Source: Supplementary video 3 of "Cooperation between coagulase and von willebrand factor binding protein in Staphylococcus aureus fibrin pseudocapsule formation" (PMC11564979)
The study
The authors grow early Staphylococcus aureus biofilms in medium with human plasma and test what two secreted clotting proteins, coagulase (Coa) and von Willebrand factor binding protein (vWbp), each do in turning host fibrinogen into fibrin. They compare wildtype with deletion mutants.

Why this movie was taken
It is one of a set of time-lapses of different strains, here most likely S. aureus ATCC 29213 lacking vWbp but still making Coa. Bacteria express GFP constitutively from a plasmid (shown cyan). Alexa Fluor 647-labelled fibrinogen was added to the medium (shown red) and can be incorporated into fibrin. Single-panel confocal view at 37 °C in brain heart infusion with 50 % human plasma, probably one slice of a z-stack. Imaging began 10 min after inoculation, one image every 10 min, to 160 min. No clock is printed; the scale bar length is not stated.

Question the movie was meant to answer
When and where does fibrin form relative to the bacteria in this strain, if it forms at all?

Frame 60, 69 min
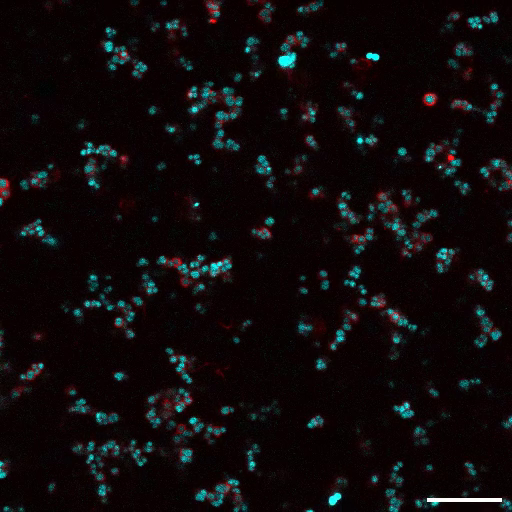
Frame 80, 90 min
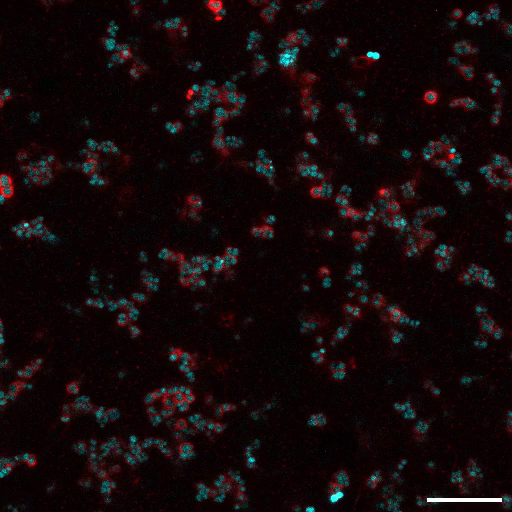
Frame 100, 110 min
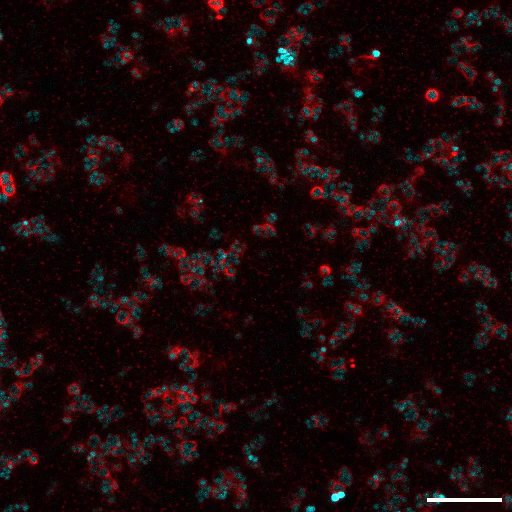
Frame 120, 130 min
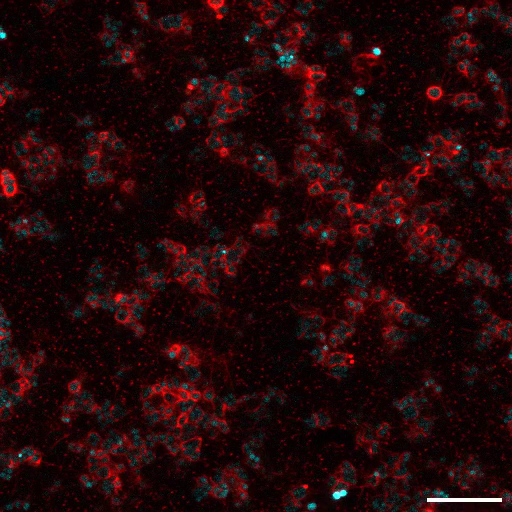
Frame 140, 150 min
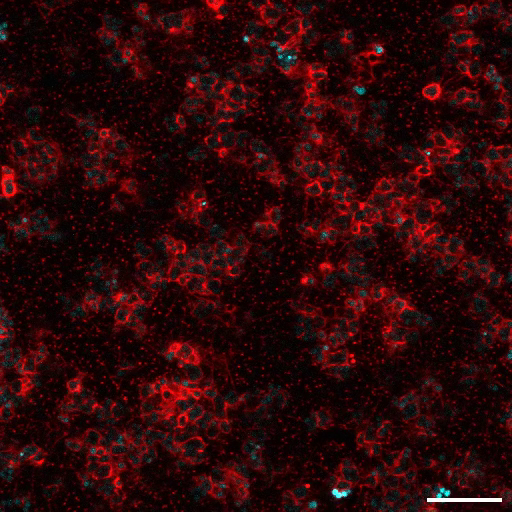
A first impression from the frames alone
A few clumps acquire a complete, bright fibrinogen shell in one imaging step, well before their neighbours. Seen: the upper-right clump is GFP-bright and bare at 56 min, carries a faint continuous rim at 61 min and a strong closed ring by about 70 min, while cocci a few cell widths away have only patches or nothing. The left-edge object shows a comparably strong shell by about 70-80 min. Most groups only reach closed outlines after 120 min. Inference: cells sharing the same medium differ sharply in local clotting. That suggests a few early or high Coa producers (or cells retaining Coa at the surface) and a short-range, switch-like coating rather than a smooth response to Coa accumulating in the shared medium.

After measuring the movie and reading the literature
One lone bacterium gains a thick coat early
In a young Staphylococcus biofilm, one lone cell (or tiny pair) was seen to gain a thick fibrin coat over about 30 minutes while one of its two traced neighbours stayed nearly bare; uneven production of the clotting enzyme, already known from gene reporters, is a likely cause but was not tested here.

Staphylococcus aureus clots plasma with secreted coagulase (Coa), and the fibrin forms a coat, the pseudocapsule, round cells. This movie matches the Fig. 2a row for the strain with Coa but no vWbp.

What could not be tested comes first. Coa was not measured, only one optical slice exists, and coat onset was not tracked for every cell. The reader's switch-like, two-group idea could be tested only on intensities at each time, and was not supported: they fit one broad, heavy-tailed distribution.

The central sight is real but small. Of the two objects named, one was watched going from uncoated to coated. It is a lone cell or tiny pair whose ring signal runs 17, 36, 83, 144, 168 from 40 to 80 min and then levels off; it is the most strongly coated detected cell from 70 min. At 70 min it was the only one of 50 isolated cells above 100 (median 14), and 10 of 400 detected cells had a strong closed ring. The left-edge object was already partly coated when it entered view.

The contrast with neighbours is mixed. One of two traced neighbours, a single cell 12 um away, stayed nearly bare. The other, a chain 6 um away, was among the top 1% by 60 min. A cell touching the left-edge pair was only weakly coated, but is cut by the image edge.

Three details need correcting. Each of 16 real images is frozen for about ten frames. The coat took about three intervals, not one. Closed outlines are common before 120 min: 29% of cells at 80 min against 40% at 160. Brightness is what stands out.

The wildtype movie has one object coated when first seen at 30 min; the Coa-lacking movie shows no cell rings, though fibres crossing cells raise the measure late. These are single fields.

I infer that cells differ in the Coa they make and hold. Signal round the profiled cell fades within about 3 um at 70 min but spreads later, and ring levels 4-7 um apart are weakly alike, more so in wildtype. So coating is not strictly private.

The source paper notes uneven fibrin and analyses the opposite minority, uncoated non-dividing cells. Stochastic coa expression in early biofilms is already published (PMC6960292). What is left as new is a glimpse of uneven coating at single-cell scale, without a measured link to coa.

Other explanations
1) Local geometry or focal plane (about 20%): an isolated cell is open to medium on all sides and may be cut at its equator. For: the object is isolated and only one slice exists. Against: it is 1 of 50 isolated cells above 100 at 70 min (median 14).
2) Growth state (about 12%): the paper's explanation for GFP-bright, uncoated, non-dividing cells. Against: the one nearly bare neighbour dims from GFP 196 to 14, as growing cells do, though loss of focus could do that.
3) Arrival already coated, or captured fibrin debris (about 10%): open for the left-edge object and the wildtype object, both first seen coated. Against for the upper-right cell: in view with no clear coat at 30-40 min.
4) Display or channel artefact (about 3%): the ring plateau is 150-180 above background, and bright GFP cells without a red ring exist; compression texture is present in red over cyan cells.

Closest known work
Nearest: PMC6960292 (opened, passages; DelMain 2020): coa promoter expressed stochastically in a subpopulation of early S. aureus biofilm cells. Same: early minority, coa. Differs: promoter reporter under flow; no fibrin coat in the passages read. Left as new: a single-cell view of uneven coat timing and strength, in very few objects and with no measured link to coa.
PMC12691657 (opened, passages): ON/OFF Sae reporter activity in mouse kidney abscesses; no coat timing in the passages read.
PMC10311078 (opened, passages): Coa:msfGFP at cell surfaces within the pseudocapsule; no onset data in the passages read.
PMC3257306 (opened, passages): Coa makes the pseudocapsule, vWbp the outer mesh, strain Newman; no single-cell onset in the passages read.
PMC5595439 (title and abstract opening only): bimodal agr switch.
PMC11564979 is the source paper.

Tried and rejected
Two groups of cells: Silverman's test gave no clear evidence against one mode (p 0.98, 0.10, 0.87, 0.91, 0.84 at 50-90 min in this movie; 0.55-0.90 in wildtype); the 60-min value is the weakest. A two-component Gaussian mixture was favoured in all movies, including the Coa-lacking control, where clipping of low values drives it, so it was not used. Note this test concerns intensity at each time, not onset times, which were not measured.
Relative cut-off 'over 5 times the median' failed: it flagged 55 cells at 80 min in the Coa-lacking control because the median there is about 4; absolute values are reported instead.
GFP as predictor: rho 0.71 at 40 min falling to about 0.2, confounded by focus and channel mixing; not used.
Tracing failed for the touching cell and the wildtype object; hand position or per-frame ranking was used. Cell detection counts depend on a threshold.
Shell diameter grew from about 2.3 to 4.1 um between 60 and 160 min at 0.2 um per pixel (75-px bar, 15 um); cells inside could not be counted.

